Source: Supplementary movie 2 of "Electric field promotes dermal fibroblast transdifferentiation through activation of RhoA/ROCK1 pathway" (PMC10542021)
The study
The authors culture normal human skin fibroblasts (HSF cells), apply a direct-current electric field (EF) of 200 mV/mm, a strength chosen to be like that of skin wounds, and examine cell behaviour, myofibroblast and matrix proteins, and RhoA/ROCK1 signalling.

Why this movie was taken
It is the EF-treated recording; supplementary movie 1 is the control without EF. Cells sit in a galvanotaxis chamber connected to silver-silver chloride electrodes through agar bridges. One grey-scale transmitted-light panel (phase-contrast in appearance); no fluorescent marker is described for this imaging. The printed label reads "200mV/mm EF"; its arrow points left, from + (right) to - (left), so the positive electrode side is at the right. Images were taken every 5 min during about 3 h of EF. No clock or scale bar is visible in the supplied frames; the file has 132 frames, but only about 39 are distinct, so many are repeats. The black side bars are padding.

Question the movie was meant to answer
How do the position, shape and arrangement of skin fibroblasts behave over time in an applied electric field?

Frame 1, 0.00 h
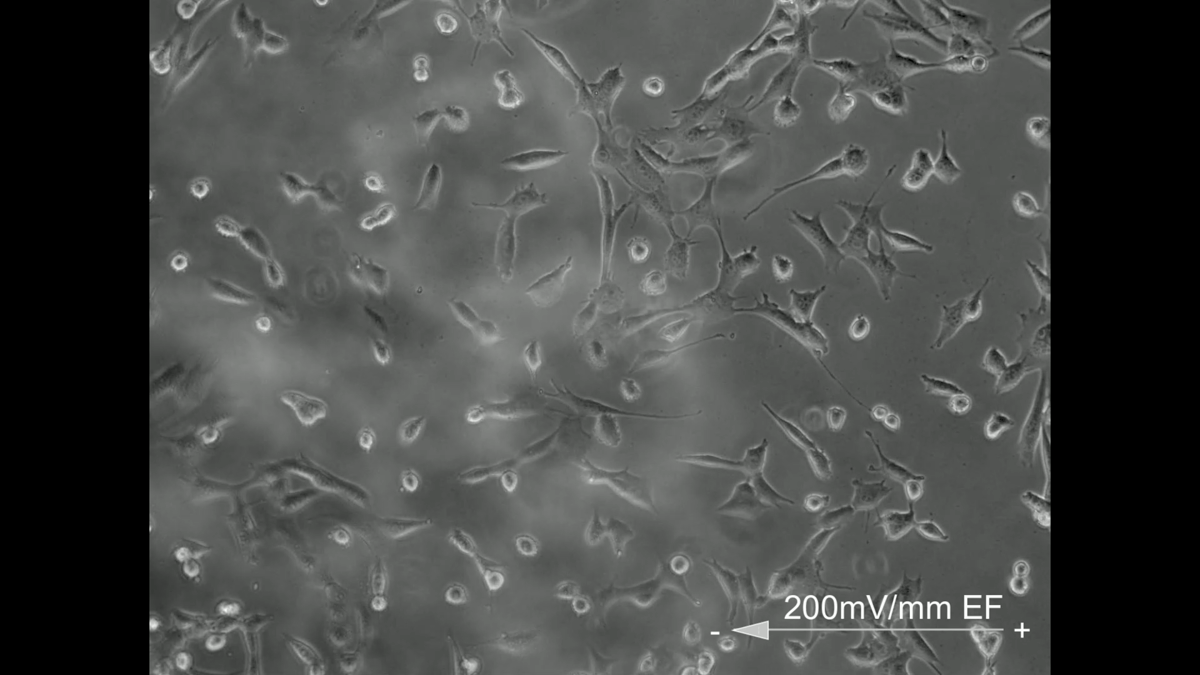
Dermal fibroblasts are the contractile, matrix-making cells of skin, and here they sit on a chamber floor at low to moderate density. Each cell normally crawls by pushing out actin-driven protrusions, gripping the substrate through integrin adhesions and retracting its rear with actomyosin tension, which RhoA/ROCK1 helps set. In injured skin, ion currents leaking through the broken epithelium create a lateral field, and the 200 mV/mm used here imitates it. The movie asks whether that cue biases protrusion and contraction enough to move, reshape or realign the cells. Membrane proteins and local voltage are plausible sensors, but transmitted light cannot show them.

At the outset the population is mixed and shows no obvious common axis. Many fibroblasts are spread as spindles or stellate cells with long thin processes, pointing along, across and obliquely to the field, and several touch to form a branching network midway between the electrodes and toward the positive side. Scattered among them are compact, phase-bright round cells, some paired; these are poorly spread and could be still attaching, dividing or dying, which one frame cannot separate. Toward the negative side some cells are blurred by focus, so their edges are less reliable. This is the baseline for judging direction and alignment.

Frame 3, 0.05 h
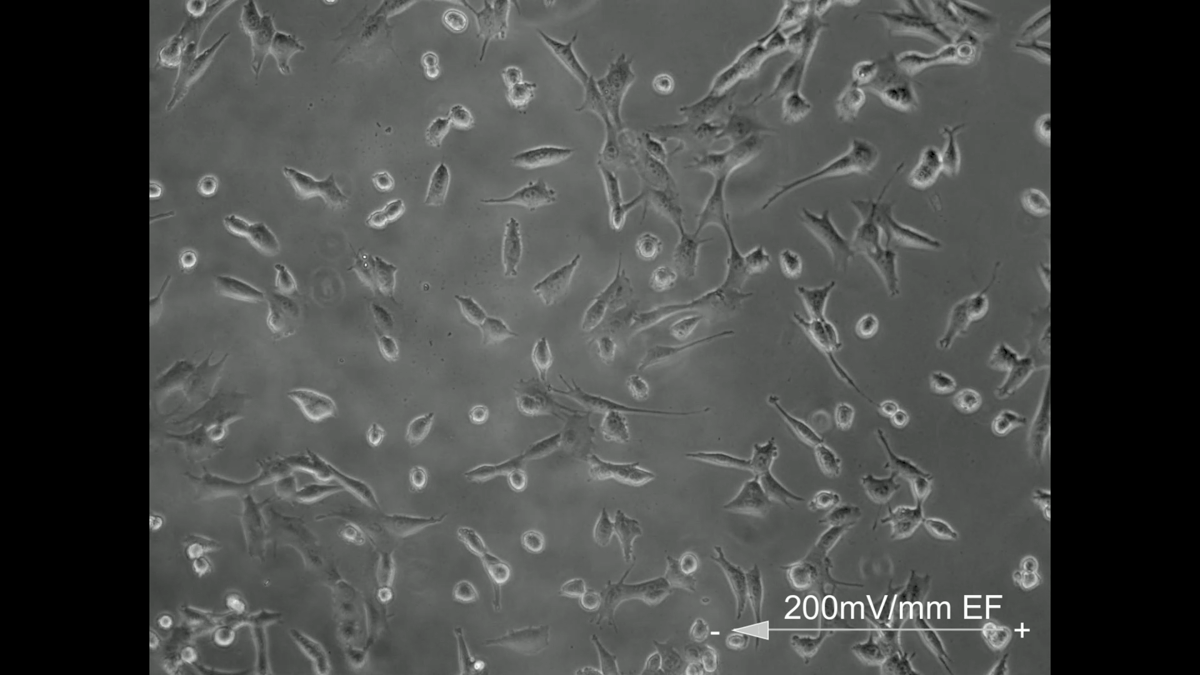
The fibroblasts' first visible changes are local retractions and broken contacts, not directed migration. Several cells pull in extended processes. Near the centre of the network, a long process running across the field shortens markedly. A stellate cell and the spindle below it, previously joined, now have a gap between them. Toward the negative side, an elongated cell draws its body away from a round neighbour, leaving it isolated. Toward the positive side, one spindle withdraws its negative-facing end from the network, keeping its long process toward the positive electrode.

Such shortening fits actomyosin tension exceeding adhesion at weak ends or cell-cell contacts; RhoA/ROCK1 probably contributes, but is not seen here. Fibroblasts also retract without a field, so this alone cannot be credited to the EF. Retractions point several ways and long axes remain mixed, so neither a common direction nor alignment is evident. The small displacement toward the positive side shared by nearly all cells and debris is frame drift, not galvanotaxis.

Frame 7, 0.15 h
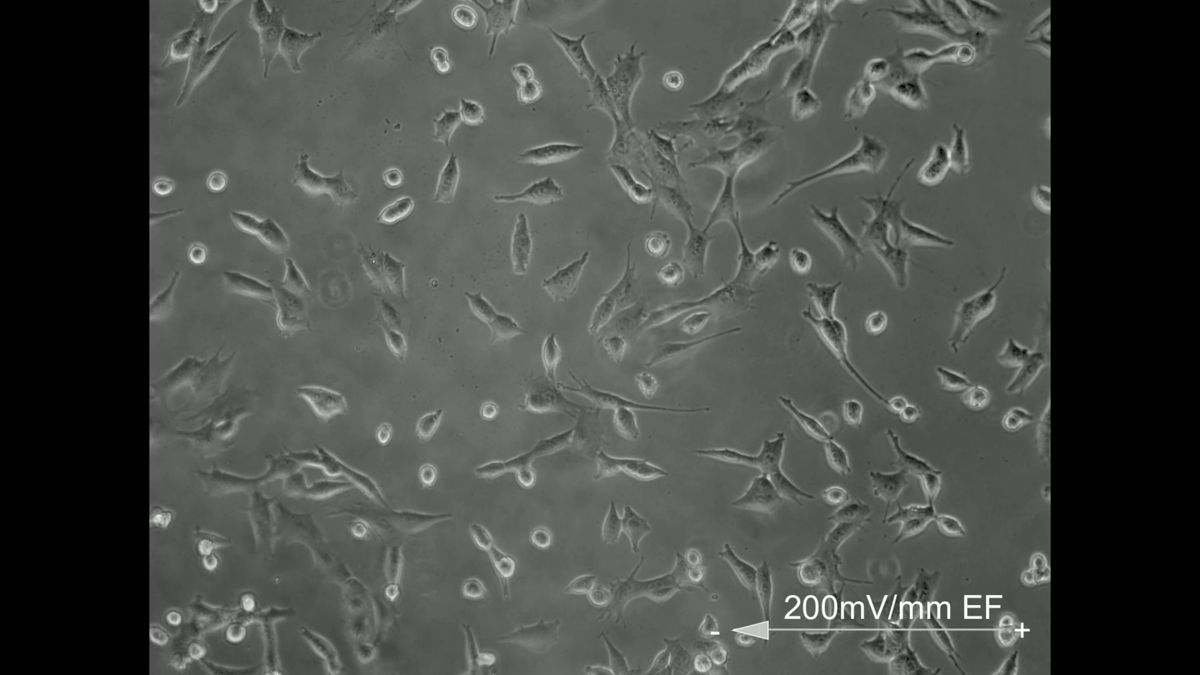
The fibroblasts keep remodelling cell by cell, and several compact ones now spread, so protrusion and adhesion are active alongside the earlier retractions. Near the positive side, a rounded cell beside a round neighbour becomes a tapered spindle. On the negative side, a blunt cell in a small cluster sharpens into a triangle, and its bright-edged neighbour flattens. An isolated teardrop cell nearby keeps its pointed end toward the negative electrode while its opposite margin becomes broader and more angular. Probably actin-driven edges are gaining integrin grip, which suggests that at least some compact cells were viable and attaching, not dying.

Contraction continues elsewhere: at the edge of the central network, an elongated cell pulls up its free end and becomes shorter and more oblique. Once the shared frame drift is discounted, cell bodies barely move, and their axes remain mixed. No field-directed migration or alignment is evident yet, and spreading alone could occur without the EF.

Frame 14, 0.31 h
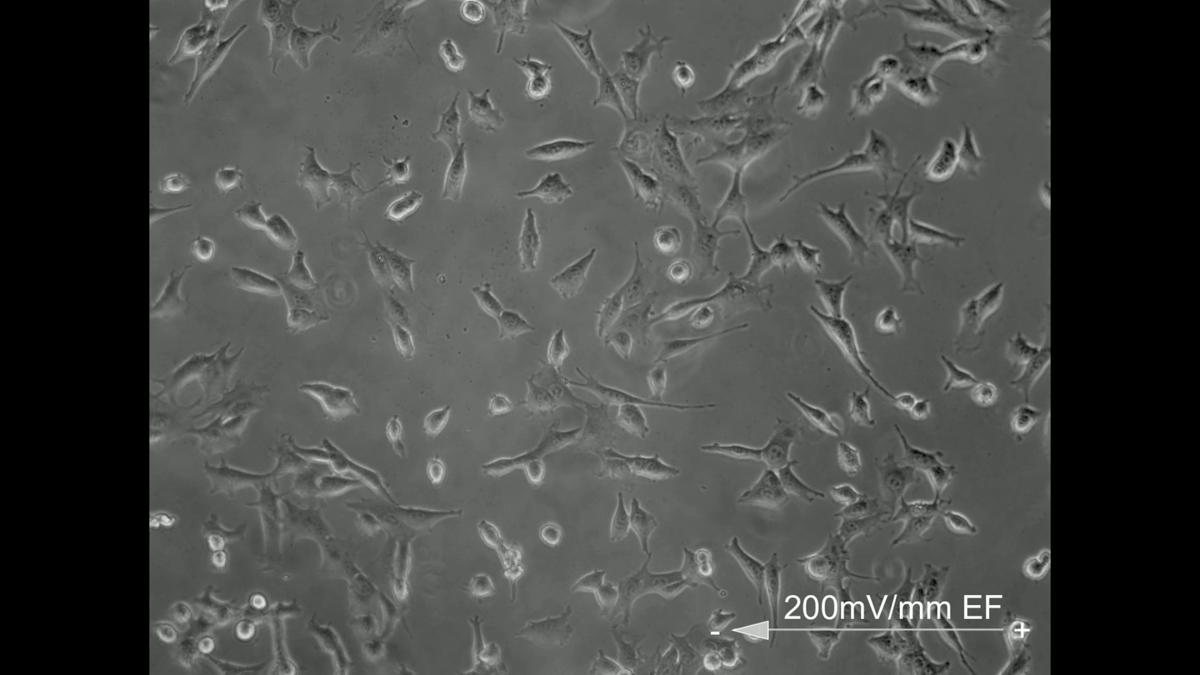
The spreading that began in a few cells is now widespread, as formerly round fibroblasts across the field convert adhesion into shape. One near a ruffled spindle on the negative side turns spiky, and a round partner of a small pair flattens into a star and leaves its neighbour. Another becomes a narrow spindle with a tail late in the interval, while a round cell beside the central network flattens against it. Actin protrusions gaining integrin grip probably drive this, so many round cells were viable and settling.

Contraction persists: toward the positive side, two touching spindles separate and the lower one shortens to an oval. Toward the negative side, one bright cell has become lobed by mid-interval and stays so, suggesting cortical blebbing from high actomyosin pressure or early death.

A few new spindles point across the field, but the new processes take varied directions and many established cells keep mixed axes. Beyond drift, no collective migration is apparent, and spreading alone does not implicate the EF.

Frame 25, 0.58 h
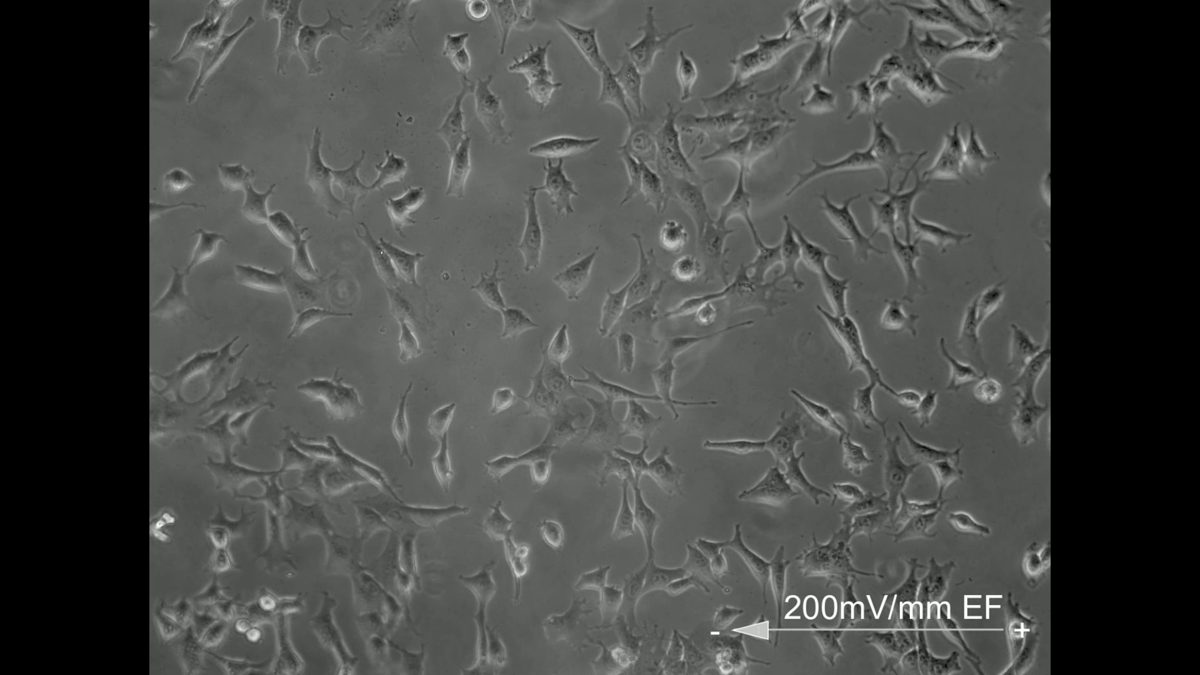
The fibroblasts are moving from simple spreading to elongation and reconnection, and many of the newly formed long axes run across the field. On the negative side, a small spindle lengthens at both ends, while its neighbour sends a process up to touch the cell above. Nearer the centre, one spindle similarly extends to a stellate cell. Toward the positive side, blunt cells sharpen and join a neighbour into a chain running obliquely across the field, and a bright oval cell flattens into a triangle. Actin-driven extension, stabilised by adhesion and tension, probably turns these shapes into spindles.

This is the first hint of orientation bias. In other work, fibroblasts often align perpendicular to such fields, but contact guidance between neighbours could also contribute. Exceptions remain: one negative-side cell grows a process toward the positive electrode, and several older spindles still lie along the field. Two central cells remain round. Beyond slight drift, cell bodies show no collective migration, so shape is changing faster than position.

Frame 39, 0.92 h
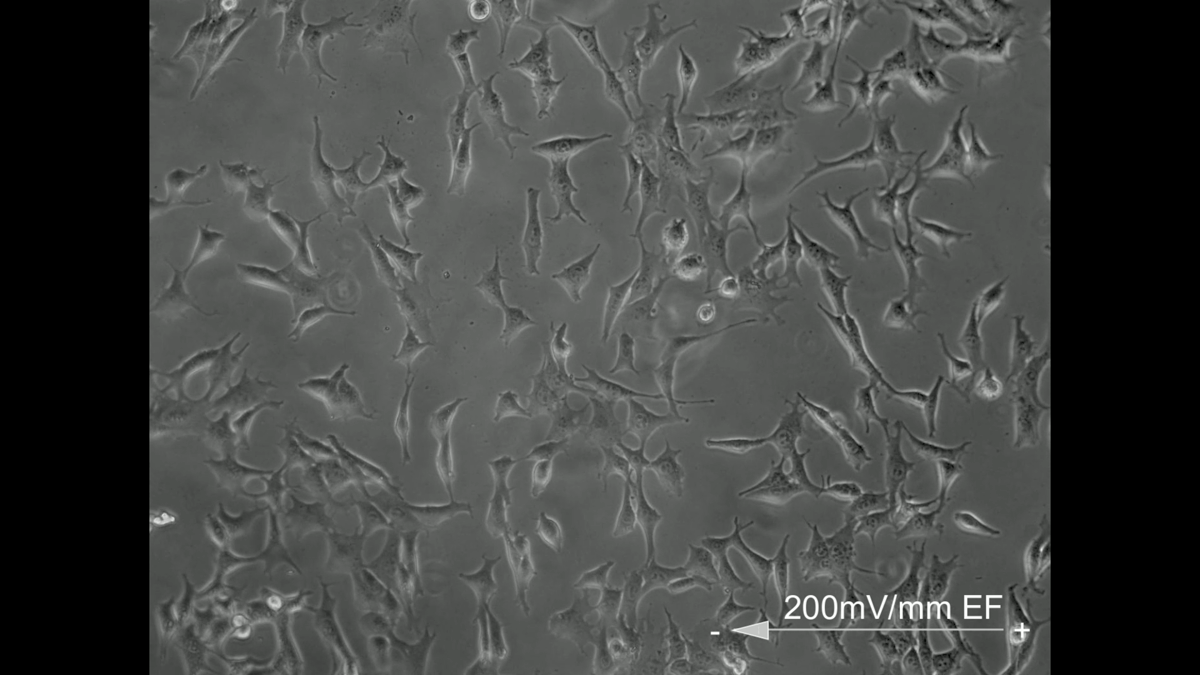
The fibroblasts are consolidating across-field shape through extension, contact and selective withdrawal, which strengthens the earlier hint of orientation bias. The clearest case lies toward the negative side of centre, where a cell stretched along the field redirects its blunt end toward the stellate cell below. By mid-interval they form a column across the field, leaving only a thin bridge to its former neighbour. Below it, a bright, lobed cell flattens into a tapered spindle, so it was viable. Nearby across-field spindles touch end to end, and a round cell spreads into a triangle.

Beside the central network, a spindle lying along the field quickly pulls in and rounds up, probably through cortical actomyosin contraction; mitotic entry or loss of adhesion could look the same. Two larger round cells beside it remain unspread.

Removal of along-field processes may thus contribute to alignment alongside new growth, but neighbour contact could guide both. Another spindle lengthens along the field. Measured against debris stuck to the floor, cell bodies have edged toward the positive electrode by less than a tenth of a round cell's diameter since 0.05 h, so any migration is still far smaller than the change in shape.

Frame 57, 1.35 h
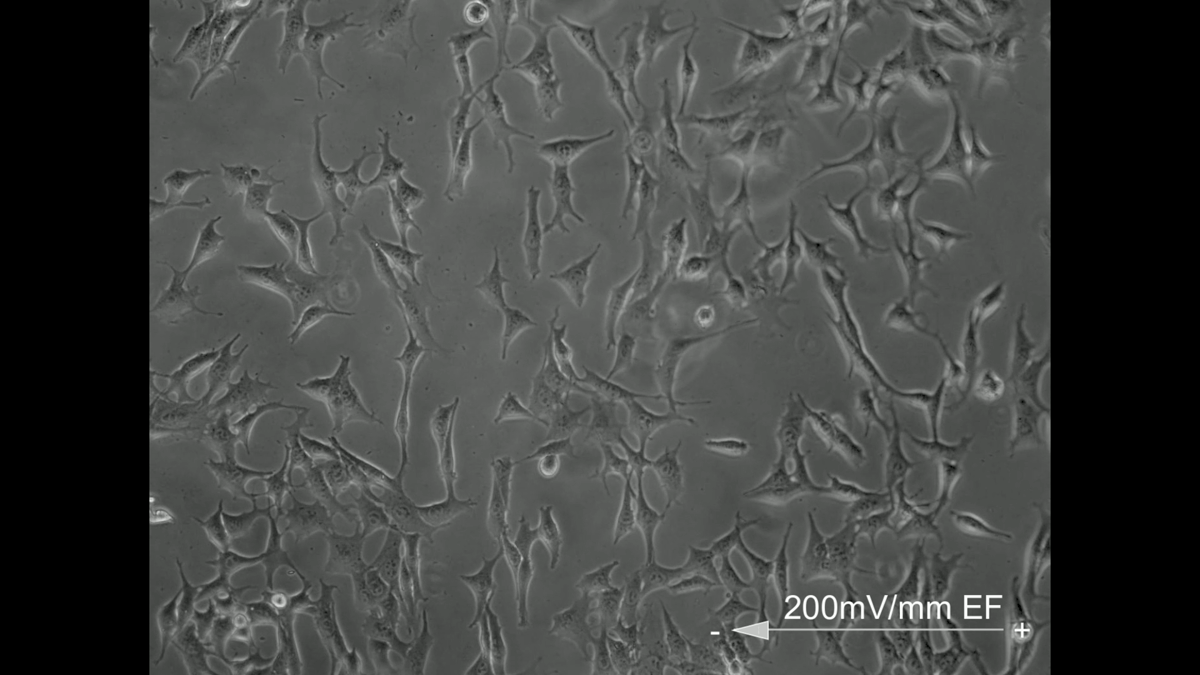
The fibroblasts keep reinforcing across-field shapes and links, while one prominent along-field cell loses its anchorage. Toward the positive side, a spindle that pointed at the negative electrode withdraws from its stellate neighbour late in the interval, leaving a short, isolated lens still lying along the field: it has contracted, not rotated. On the negative side, a slender across-field spindle lengthens to join the cells at both its ends into a long column.

Spreading also continues. The two larger round cells beside the central network flatten, the upper into an across-field spindle, so they were viable; a smaller one nearby flattens early, but another stays round. Below the network, an oval cell sprouts processes and elongates across the field, while its neighbour gradually rounds up, through detachment or possibly mitotic entry.

Probably, adhesion and tension now stabilise across-field ends better, though neighbour guidance remains possible. Some cells still extend obliquely or along the field. Bodies again edge toward the positive electrode relative to stuck debris, but by only a few hundredths of a cell diameter, and field-free control cells shift about as much over the same time, so this interval alone is no evidence for galvanotaxis.

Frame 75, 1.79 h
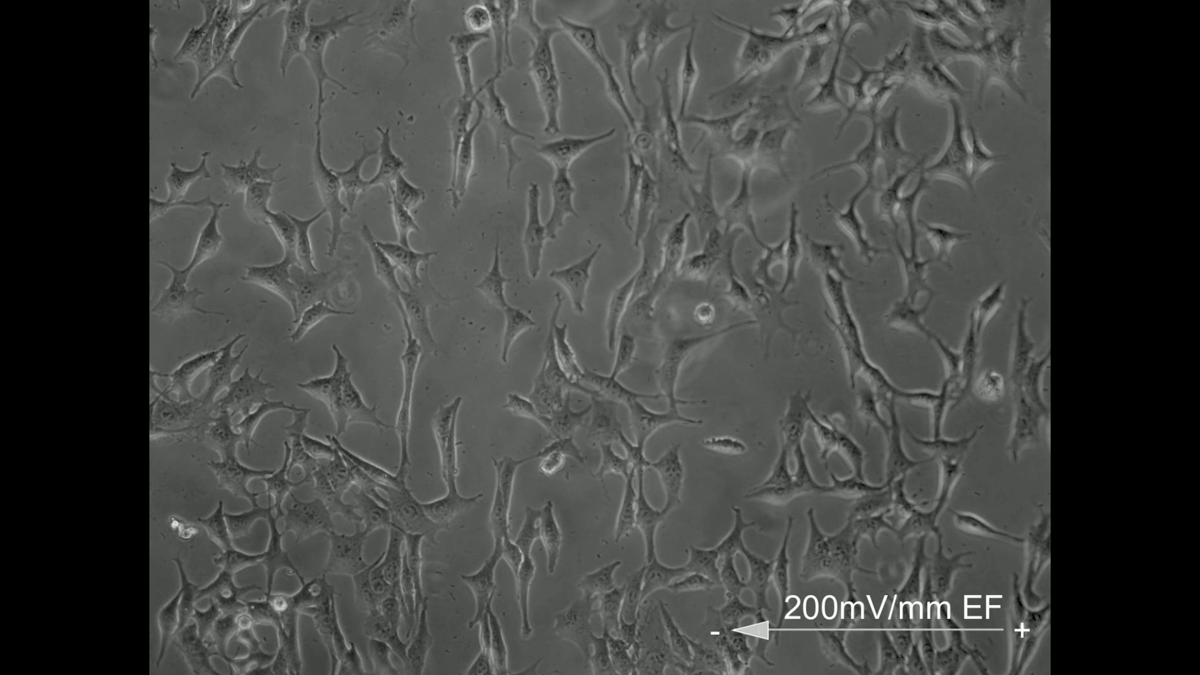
The fibroblasts are now mostly refining across-field shapes, by both removing side processes and extending ends. The clearest case is a stellate cell in the upper centre, which loses its negative-facing arm and narrows into a long spindle across the field. Toward the negative side, two cells become linked by a fine, long process. Probably, actin-driven extension persists where adhesions hold while actomyosin clears weaker sides, though neighbour contact could also guide these ends. The response is not uniform: an elongated cell near the positive electrode extends farther toward it, and the isolated lens shortens without turning or respreading.

The rounded cell below the network begins to divide. It stays spherical through 1.69 h and by 1.79 h is elongated with a waist, as in cytokinesis, its axis tilted roughly midway between along and across the field.

A second population is also emerging. Short, dark, uniform rods become common in the spaces between fibroblasts, changing place from one image to the next; they are most likely contaminating bacteria, though transmitted light cannot identify them.

A bright refractile body at the negative margin shifts abruptly late in the interval, like loose material. Attached cell bodies do creep, on average about 0.15 of a round cell's diameter toward the positive electrode since 0.05 h relative to stuck debris, too little to see in single cells.

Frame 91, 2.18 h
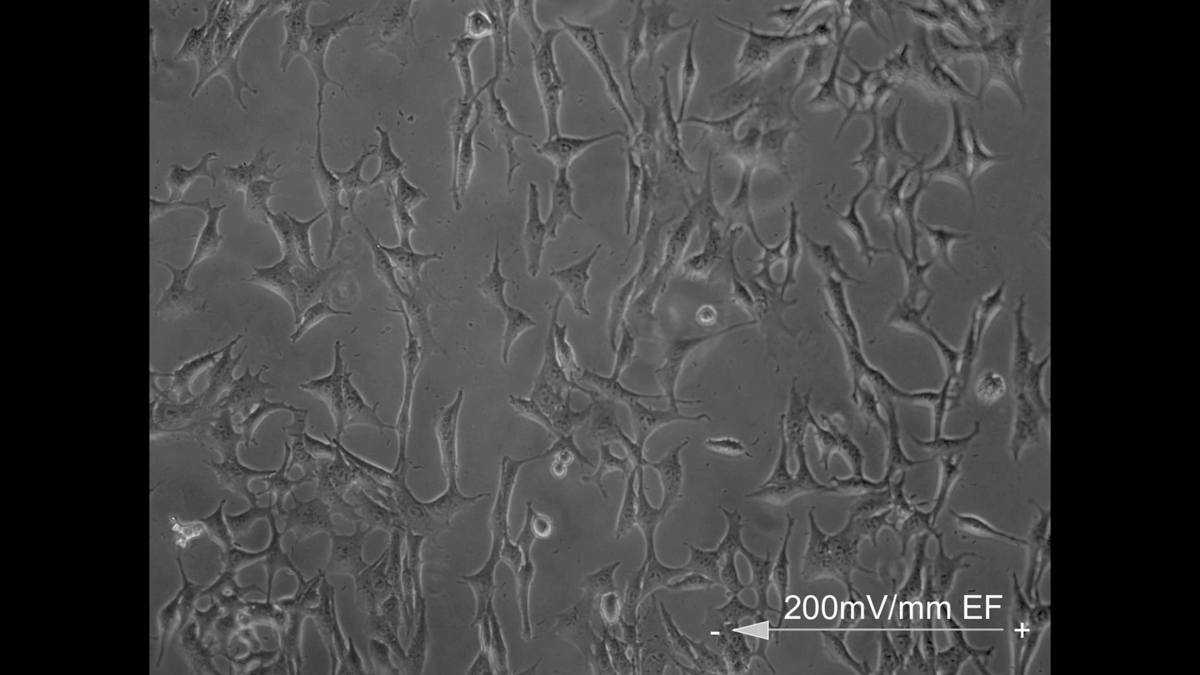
Rounding and cell division now add to the remodelling, while the across-field arrangement of the attached fibroblasts persists. Below the central network, the waisted cell separates early into two round daughters, and the pair swings from its oblique cleavage axis to lie stacked across the field by about 1.96 h, so contact and spreading after cleavage, not only the mitotic spindle, set how daughters lie. Nearby, an across-field spindle keeps its shape until about 1.98 h, then pulls in and is a bright sphere by 2.18 h; another cell farther below has also rounded. Cortical actomyosin tension and loosened adhesion probably drive both, before division or detachment.

Links still grow: in the upper centre, an across-field spindle joins the triangular cell below it, whose positive-facing arm reaches the next column, so along-field extension remains possible. The isolated lens stays along the field and puts out no lasting process; one of the free dark rods merely lies against its tip in the latest image.

Near the negative margin, a round cell flattens into its cluster, while the refractile clump enlarges and becomes irregular, probably dying material. Cell bodies continue their very slow average creep toward the positive electrode, which remains small beside the changes in shape.

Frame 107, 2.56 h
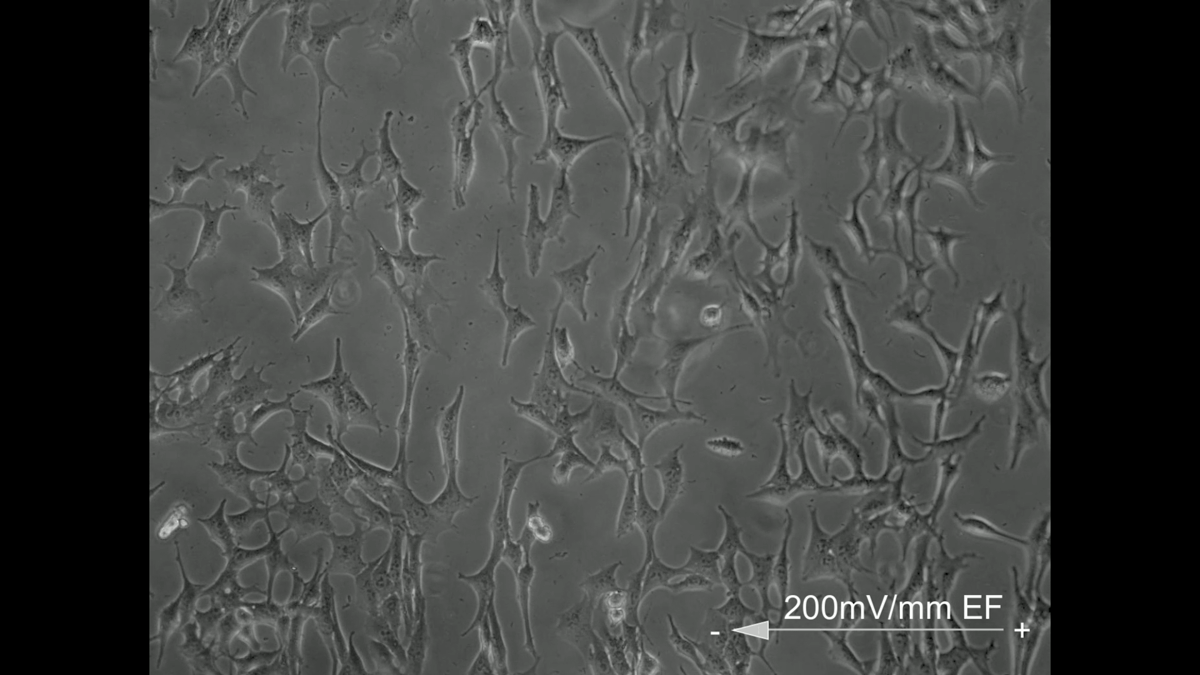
Cell division now stands out while the across-field arrangement goes on strengthening slowly. The fibroblast that rounded up below the central network stays spherical through about 2.44 h, begins to elongate by 2.49 h, and is a pair by 2.56 h. The rounded cell farther below also ends as two stacked bodies. The earlier pair flattens against the network, as viable daughters would. The axes are not uniform: the lowest pair is stacked across the field, but the new pair beside the long spindle cleaves obliquely, so these divisions give no clear sign that the field orients the mitotic spindle.

Spreading continues in the textured sphere near the positive electrode, which broadens and flattens along the field, and in a bright cell at the upper edge, which becomes angular. The isolated lens stays small and along the field, without regaining processes. The refractile clump turns and changes shape, consistent with loose, dying material. Dark rods remain scattered between the fibroblasts, some now clumped on the floor, as growing bacteria would be.

Most long spindles and columns persist and more cell edges lie across the field than before. Average creep toward the positive electrode continues, but over this interval it is no larger than the control can explain.

